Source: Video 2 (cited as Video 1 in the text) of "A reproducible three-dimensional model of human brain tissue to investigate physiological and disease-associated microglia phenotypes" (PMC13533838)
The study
The authors aggregate neurons, astrocytes and microglia, each differentiated separately from human induced pluripotent stem cells, into sphere-like 3D cultures (3BTMs), and examine their maturation, function and use for modelling Alzheimer's disease.

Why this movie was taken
It is part of the functional tests of the neurons. A whole-mount, living 3BTM at 3 months was loaded for 1 h with the calcium dye Fluo-4 AM (grey, brighter when calcium rises) and imaged by confocal microscopy (25x water objective, 2x zoom). The dye is not specific to one cell type. No stimulation is described. Single panel; the iPSC line and exact cell combination are not stated for this movie. The printed clock runs 00:00 to 08:11, apparently min:s, over 294 frames (about 1.7 s per frame); the methods give about 400 ms per frame, so the timing is uncertain. No scale bar.

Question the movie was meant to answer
Does calcium in the cells change over time without stimulation, and how do any changes in different cells relate in time?

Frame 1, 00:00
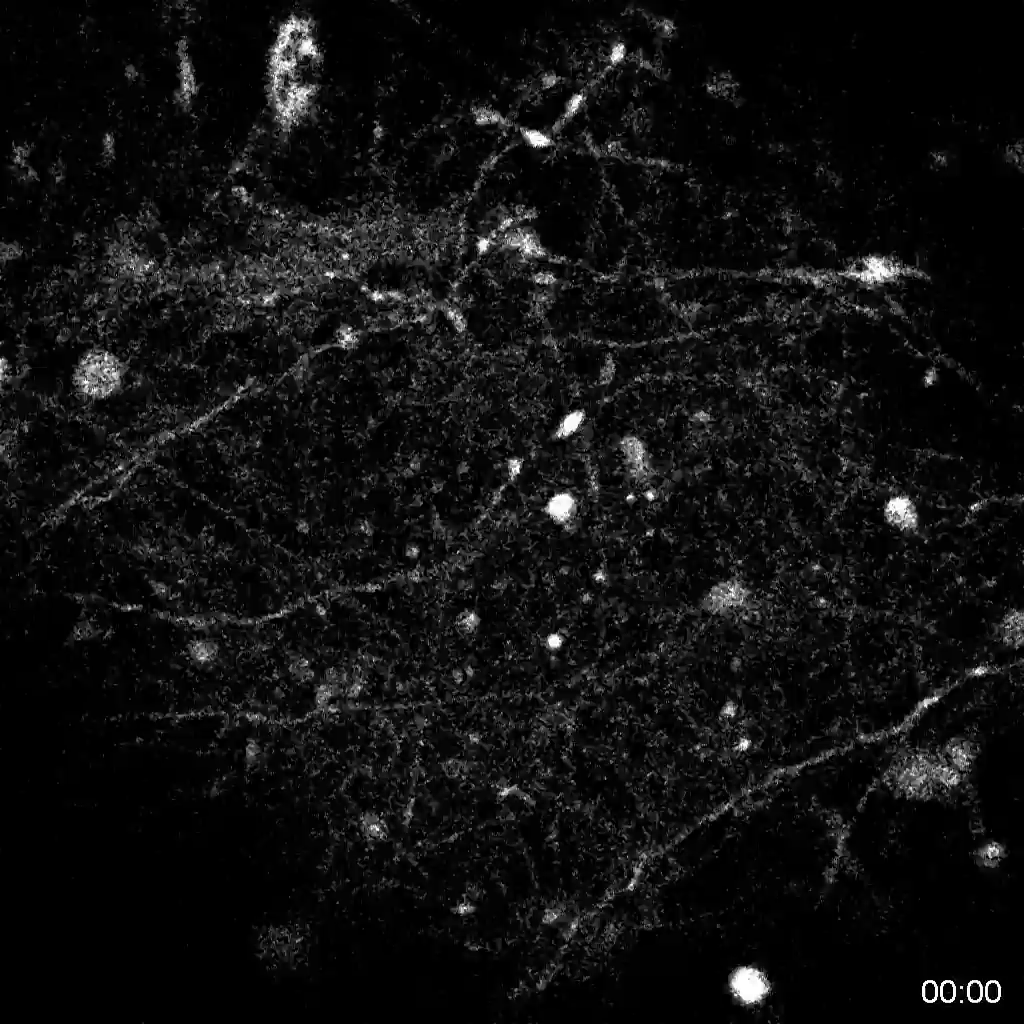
The cells here form a small brain-like tissue, a three-month culture in which iPSC-derived neurons and astrocytes, with or without microglia, have grown together into a dense mesh. Neurons and astrocytes keep resting cytosolic calcium near 100 nM by pumping it out or into the ER. In neurons, firing opens voltage-gated channels and synaptic input opens NMDA receptors, giving quick rises that decay over a second or so; astrocytes mostly release calcium from the ER through IP3 receptors, in slower waves. Fluo-4 AM is trapped inside cells once esterases cleave it, then brightens as it binds calcium. With no stimulus described, any transients should reflect the tissue's own activity, and their timing may show whether cells are coupled.

At this starting point most of the tissue appears to sit at low calcium: a faint felt of fine processes, probably neuropil, surrounds scattered dim cell bodies. Several long, slender processes, probably neurites, cross it, some carrying brighter swellings that could be varicosities or small somata. A few compact, round bodies are very bright; they may be active, but could equally be heavily dye-loaded or dying cells with failed calcium control. One frame cannot separate calcium level from dye content; only change over time will.

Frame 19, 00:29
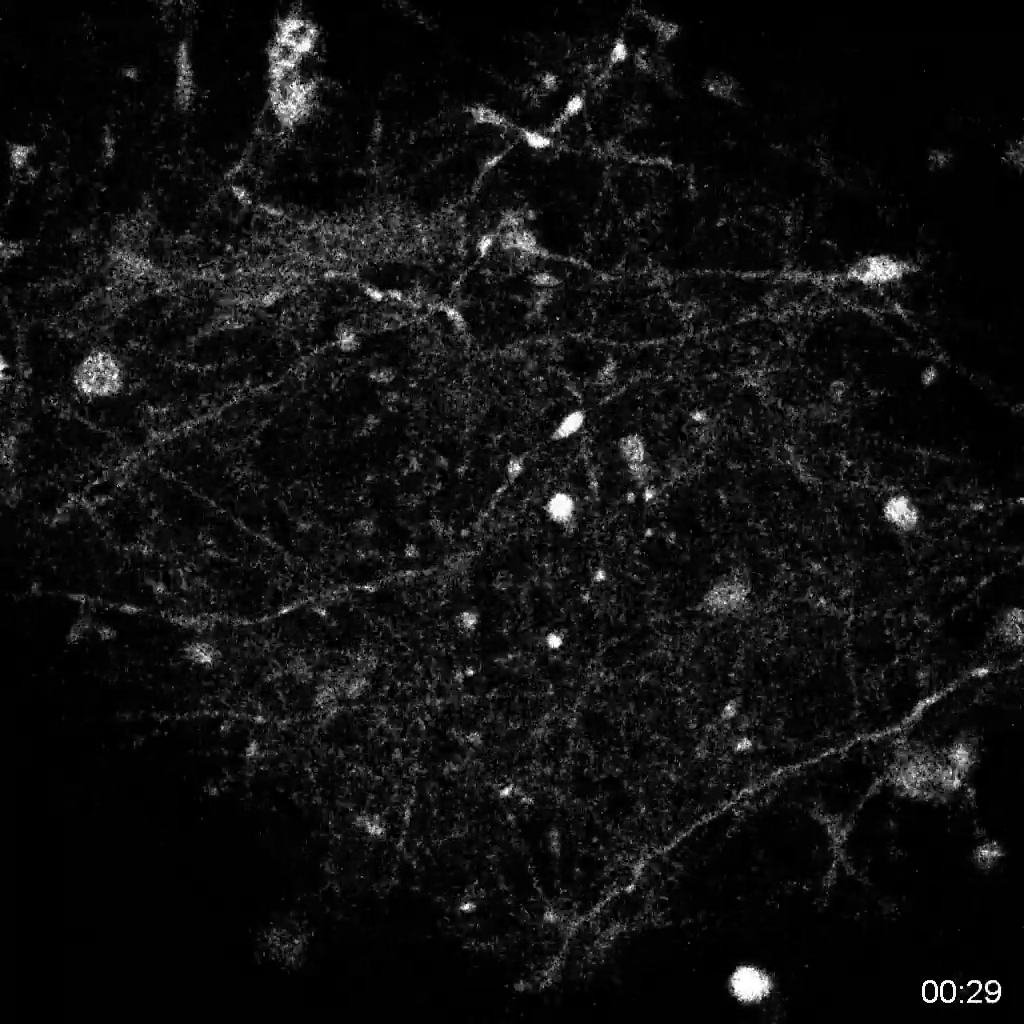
The tissue is mostly quiet for this first half minute, but the network stirs once near the start: calcium in the mesh of fine processes rises by about 40% everywhere at 00:02, has largely drained by 00:04 to 00:06, flickers up more weakly at 00:13, then rests at its lowest level from about 00:18 to 00:29. A weak, brief recruitment of neurons through shared synapses would rise together and clear like this. The dense felt at upper left and the thinner mesh in the centre and lower tissue take part alike, so the source is not one cell.

Of the two long neurites that cross at left, one descending to the right and one rising to the right, the descending one also dims gradually over the interval, as if finishing the removal of an earlier calcium load by pumps, Na⁺/Ca²⁺ exchange and ER uptake. The rising one shows no clear transient beyond flicker.

The brightest round body is at the ceiling of the display, so its steadiness says nothing about its calcium; the others near the centre stay level, which fits heavy dye loading or sustained high calcium. Single action potentials could still be missed.

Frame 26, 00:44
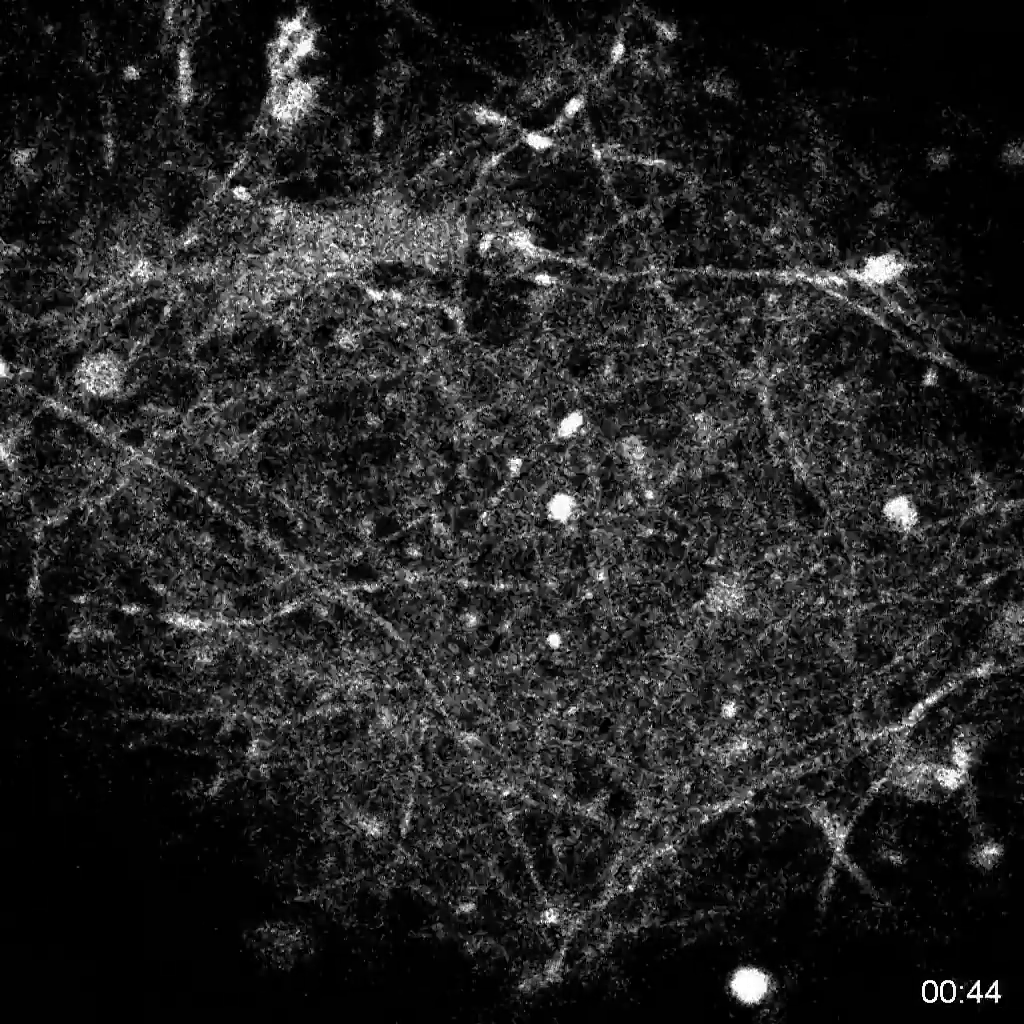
The mesh of fine processes now fires together: calcium about doubles across the neuropil at 00:32, re-peaks at 00:35, falls most of the way back by 00:40, then rises more strongly at 00:44. No travelling front is seen, which favours a neuronal network burst, although about 4 s pass on the clock before the second rise and could hide one. Recurrent synaptic excitation could recruit many axons and dendrites, opening voltage-gated channels and NMDA receptors; between bursts, clearance would restore calcium.

The dense felt at upper left behaves differently in the two events. At 00:32 it gains no more than the rest, but at 00:44 it gains about twice as much. Extra local activity, perhaps calcium release in an astrocyte whose fine branches fill the felt, may have joined the burst.

The long descending neurite at left brightens with the mesh, so it probably carries calcium from the same firing. Several larger cell bodies, including the one beside the felt and the one at the far end of the horizontal neurite, also begin to brighten, less steeply than the mesh. The round body near the centre changes little, arguing against a simple gain change. Two strong events cannot establish a rhythm.

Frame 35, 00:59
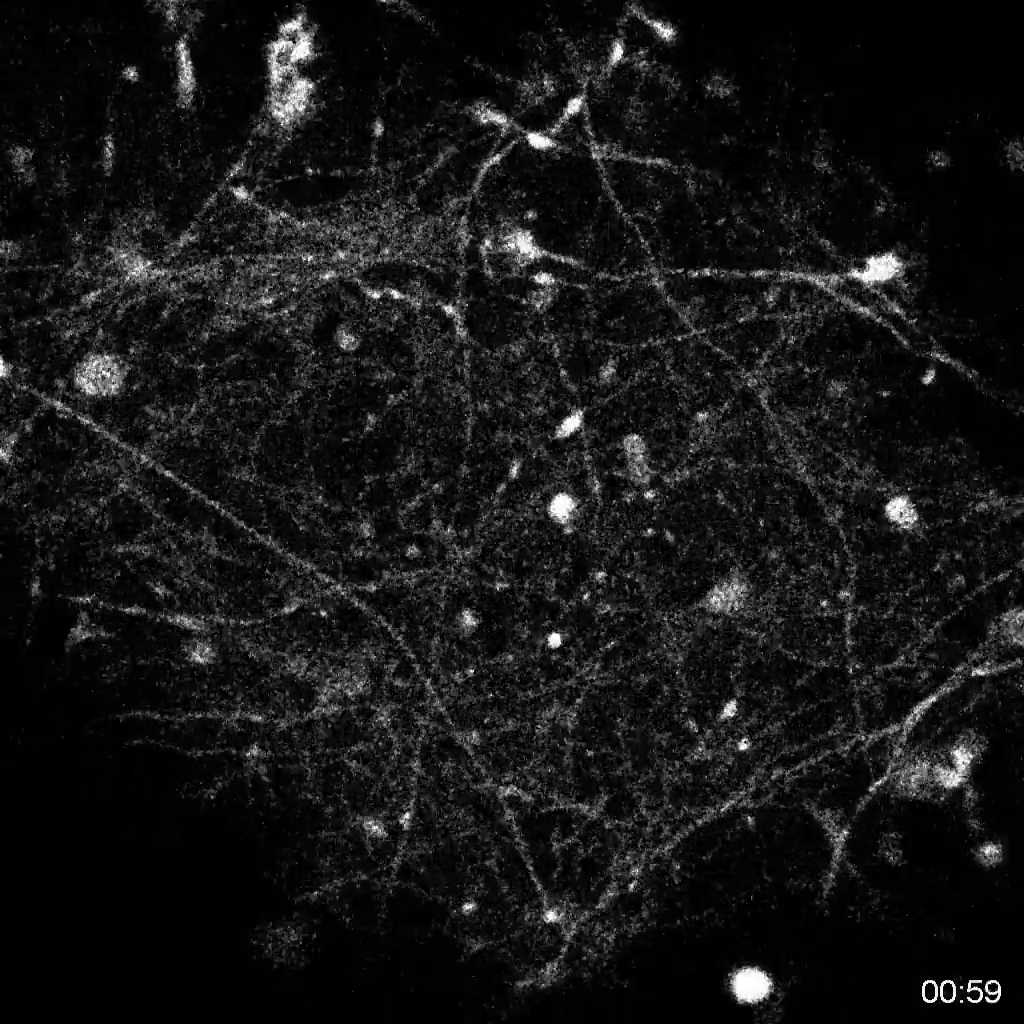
The neuropil is now recovering from its burst: its fine processes clear calcium from 00:44 to 00:59 across the whole field, losing half the rise in about 7 s, without a retreating front. The dense felt at upper left falls too but stays the brightest patch of neuropil. Plasma-membrane pumps, Na⁺/Ca²⁺ exchange and ER uptake probably do this work, helped by a pause in network firing.

This is slow for one brief burst. It could mean lingering spikes, slow calcium release from mitochondria, or astrocyte processes within the felt. The printed clock advances in uneven steps, sometimes with the same second twice, as if a faster recording had been thinned, so it is probably a better guide to the decay than 400 ms per movie frame.

Thicker structures recover later. The descending neurite at left stays high until about 00:54 before it starts to fall, so it stands out as the felt around it dims, and the larger cell bodies that rose with the burst remain bright at 00:59. A lower surface-to-volume ratio would slow clearance in this way. The rising neurite that crosses it loses contrast, which suggests a slight tissue movement.

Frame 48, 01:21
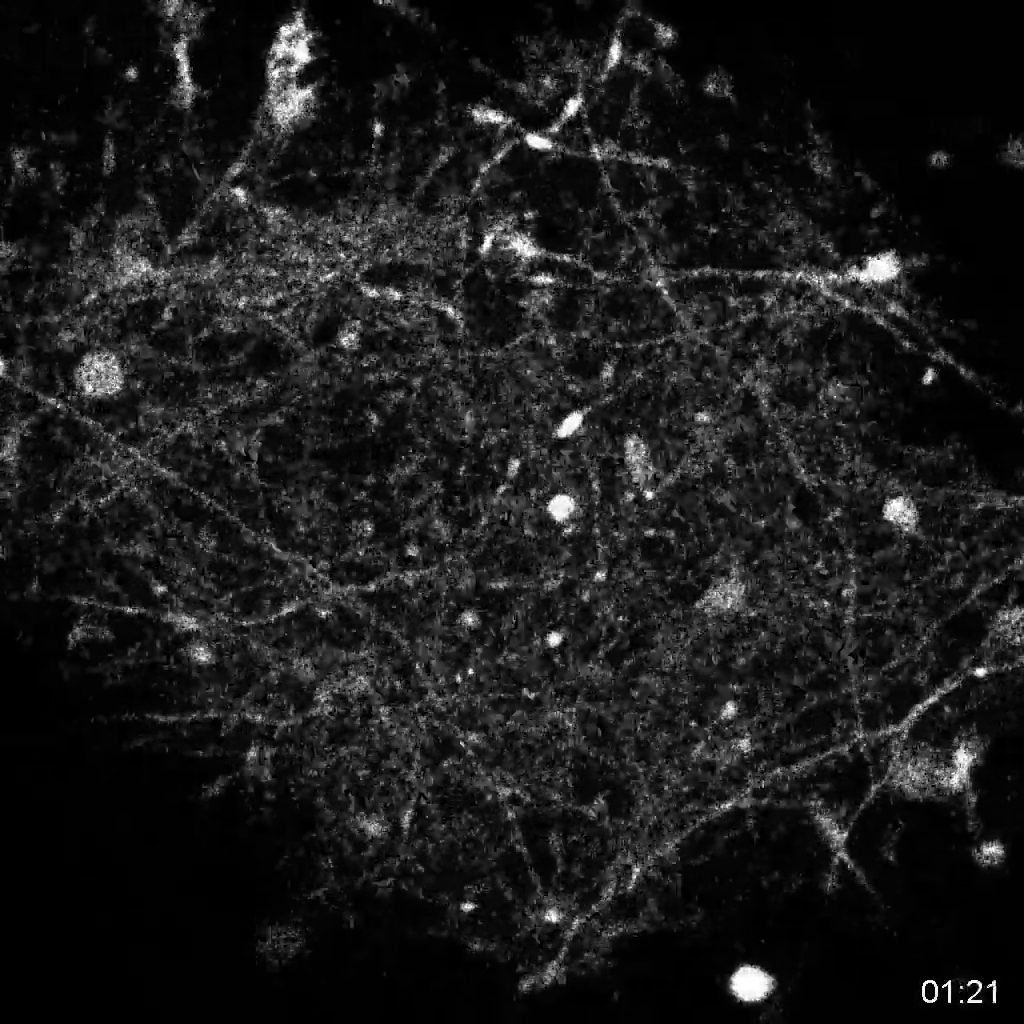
The mesh of fine processes fires together again, its third clear network burst. Calcium finishes clearing by about 01:04, lifts very slightly everywhere at 01:12, then rises by about half across the whole neuropil at 01:21, in the centre and lower tissue as well as the dense upper-left felt. No travelling front is seen, which again suggests rapid synaptic recruitment, although a fast wave could pass between frames. The clear rises so far, near 00:32, 00:44 and 01:21, are unevenly spaced, so this looks less like a fixed pacemaker than chance firing that ignites the network once transmitter stores and excitability have recovered.

The central round body changes little and the larger, dimmer soma near the centre rises only slightly, so the response lies mainly in fine processes. Their cell of origin remains unproven with this dye. The descending neurite at left keeps losing signal until the burst and then brightens with it, which fits slow clearance and a new calcium load. The crossing neurite regains contrast during the quiet, which fits tissue settling back after a small movement.

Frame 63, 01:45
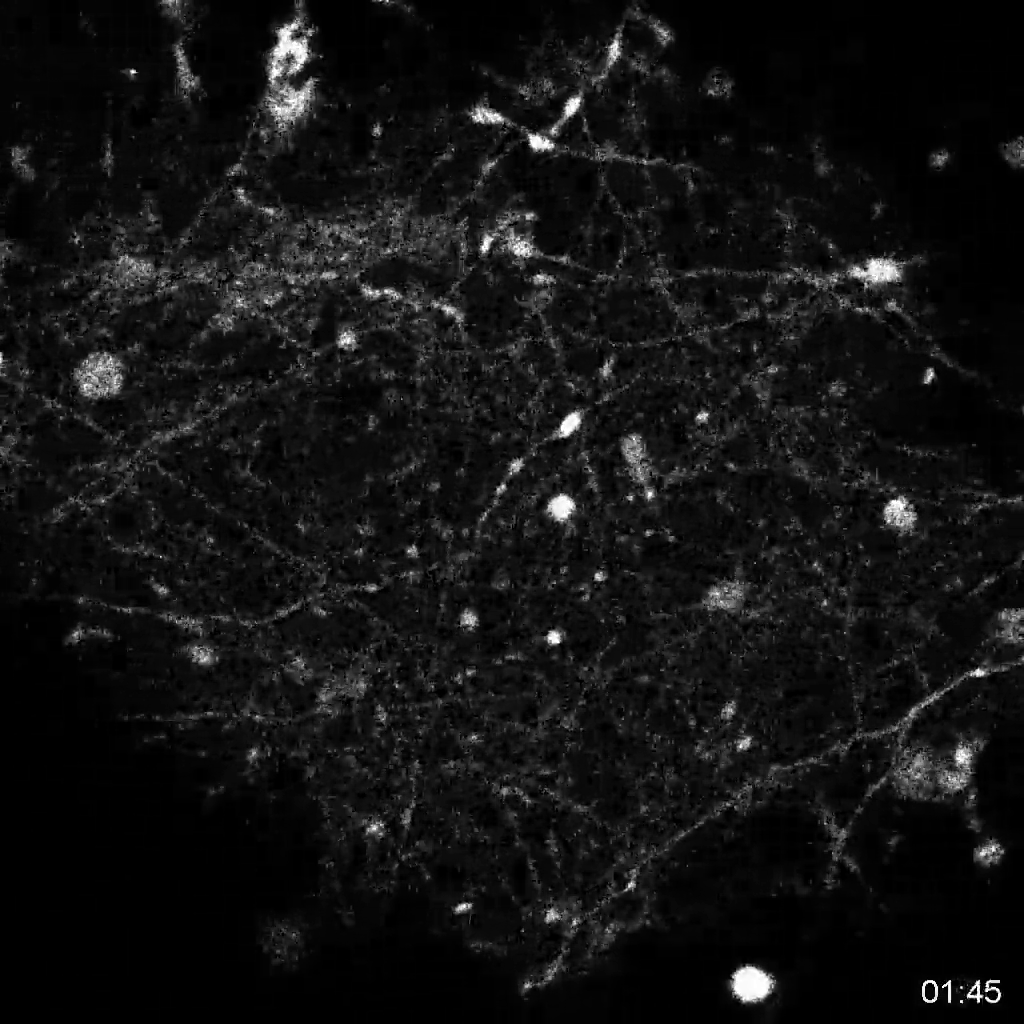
The neuropil is recovering from its third burst: calcium holds until about 01:24, then its fine processes lose most of the rise by about 01:31 and sit near baseline to 01:45 with no new event. The fall again happens everywhere at once, and the dense upper-left felt remains brightest. A decay over many seconds after a smaller burst suggests a consistent clearance process or waning activity.

Near the centre, a beaded neurite stands out beside a bright, spindle-shaped body, probably its soma, mainly because the felt around it dims; its own signal does not rise. The descending neurite at left falls along with the mesh but a little later, as expected of a thicker process that brightened in the burst and clears more slowly. The neurite crossing it shows little lasting change.

The changing clarity of these neurites is therefore mostly a calcium response against a dimming background, and need not mean that the focal plane is moving here.

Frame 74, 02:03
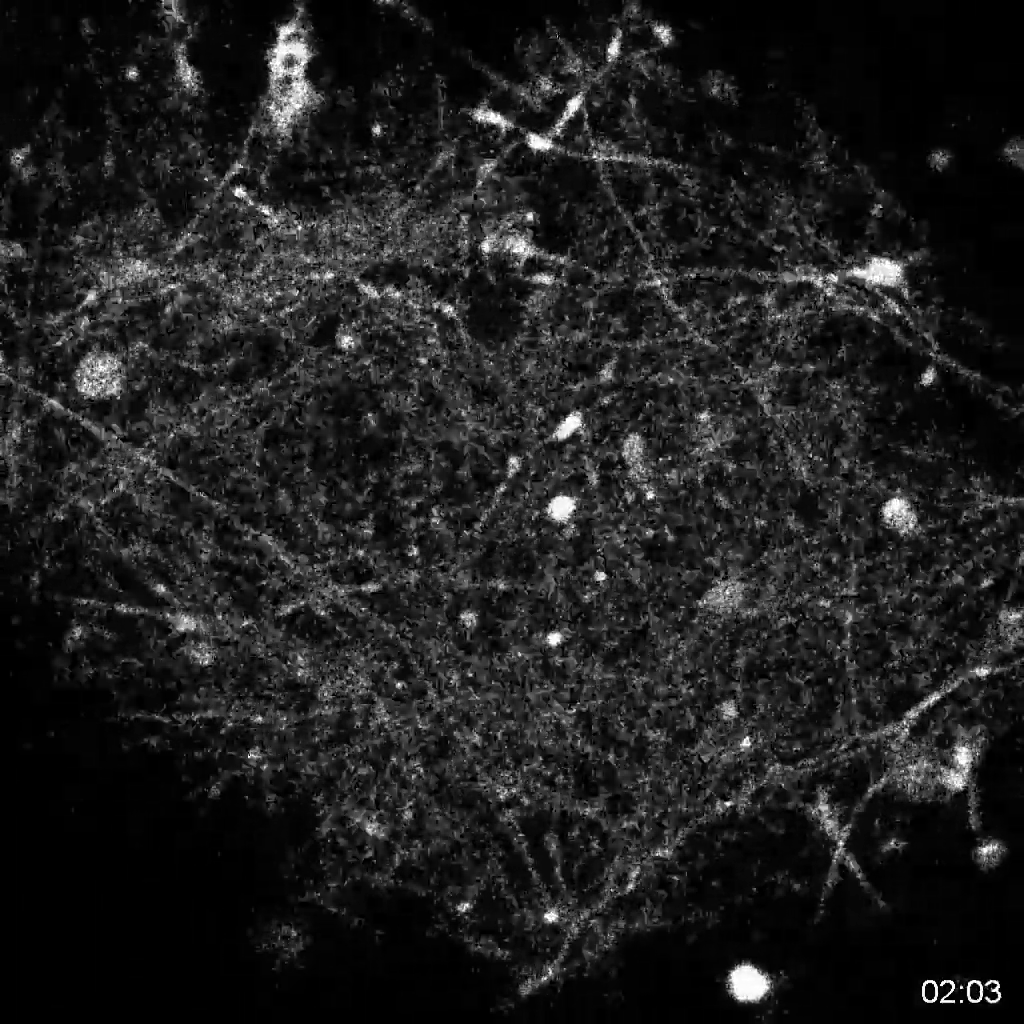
The neuropil fires together twice more, weakly and then strongly. Calcium rises by about half across the mesh at 01:48, drains back by 02:00, then nearly doubles across the whole tissue at 02:03, filling the centre, left and lower regions. Again no front is seen, and each rise is faster than its fall, as expected if recurrent synapses recruit cells quickly and slower clearance resets them.

This weak-then-strong pair resembles 00:32 and 00:44. A partial burst probably spends less transmitter and triggers less afterhyperpolarisation, leaving the network able to reignite within about 15 s. Chance could also give this pattern.

The descending neurite at left brightens with each rise, and the beaded neurite near the centre keeps its contrast, so the response looks like calcium entry and not refocusing. Some larger cell bodies, such as those beside the felt and at lower right, brighten modestly with the strong burst. The central round body stays nearly level, and dark, rounded gaps persist within the active mesh, possibly poorly loaded somata.

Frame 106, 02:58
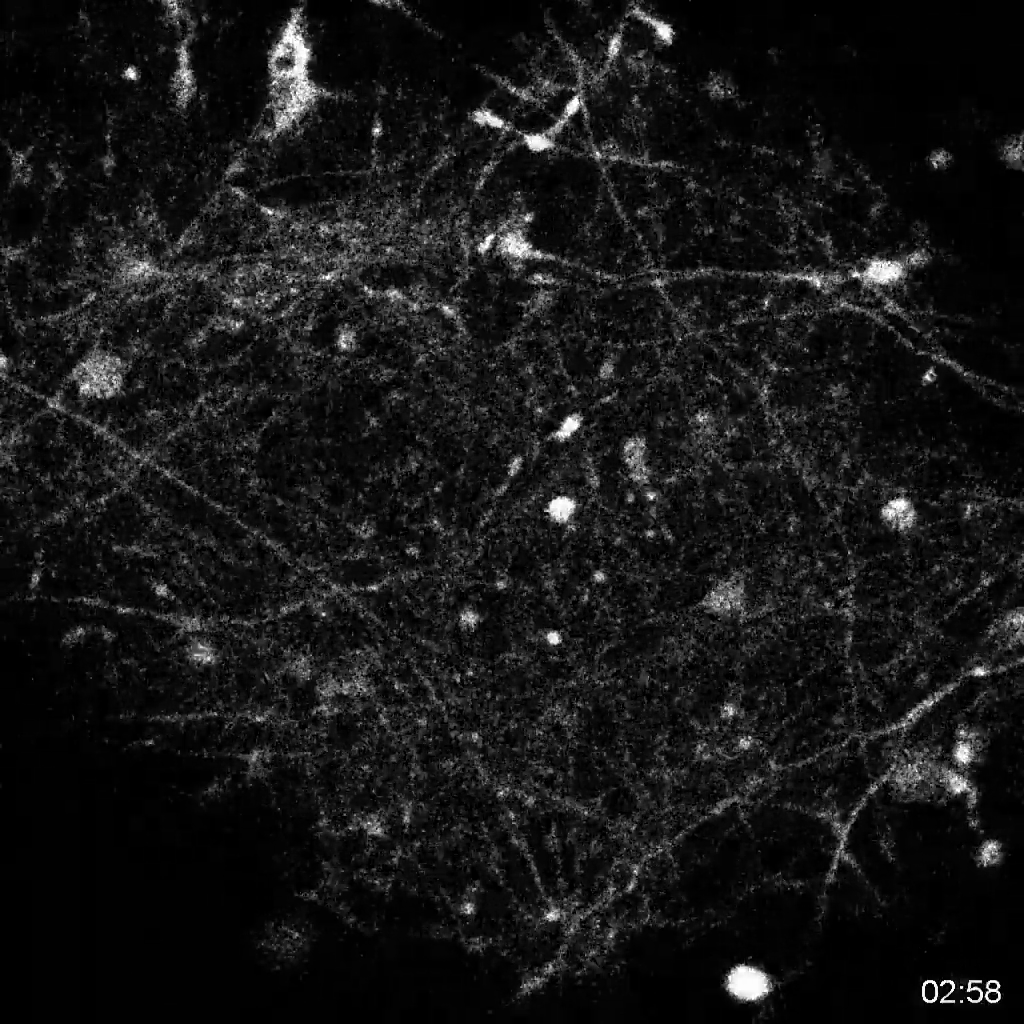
The tissue keeps bursting and resetting: calcium in the mesh of fine processes falls from its 02:03 peak by 02:12, rises again at 02:23 and drains by 02:31. At 02:40 it makes a small step across the whole field and falls back within a few seconds, so this is a separate weak event; it then climbs from 02:46 to a stronger peak at 02:49 to 02:52 before falling at 02:58. Recurrent excitation probably ignites each rise.

A strong burst is followed here by another about 20 s later, so firing strongly does not impose a long quiet. Rises are about 9 to 37 s apart so far, irregular but recurrent, as variable recovery and chance ignition would produce. Much of each rise clears within 8 or 9 s.

The left descending neurite brightens with the mesh at 02:49 and falls with it, but stays clearer at 02:58 because it clears later. The larger cell bodies beside the felt and at lower right rise modestly with the stronger bursts; the multipolar soma right of centre rises only slightly, and the central round body shows no matching cycle.

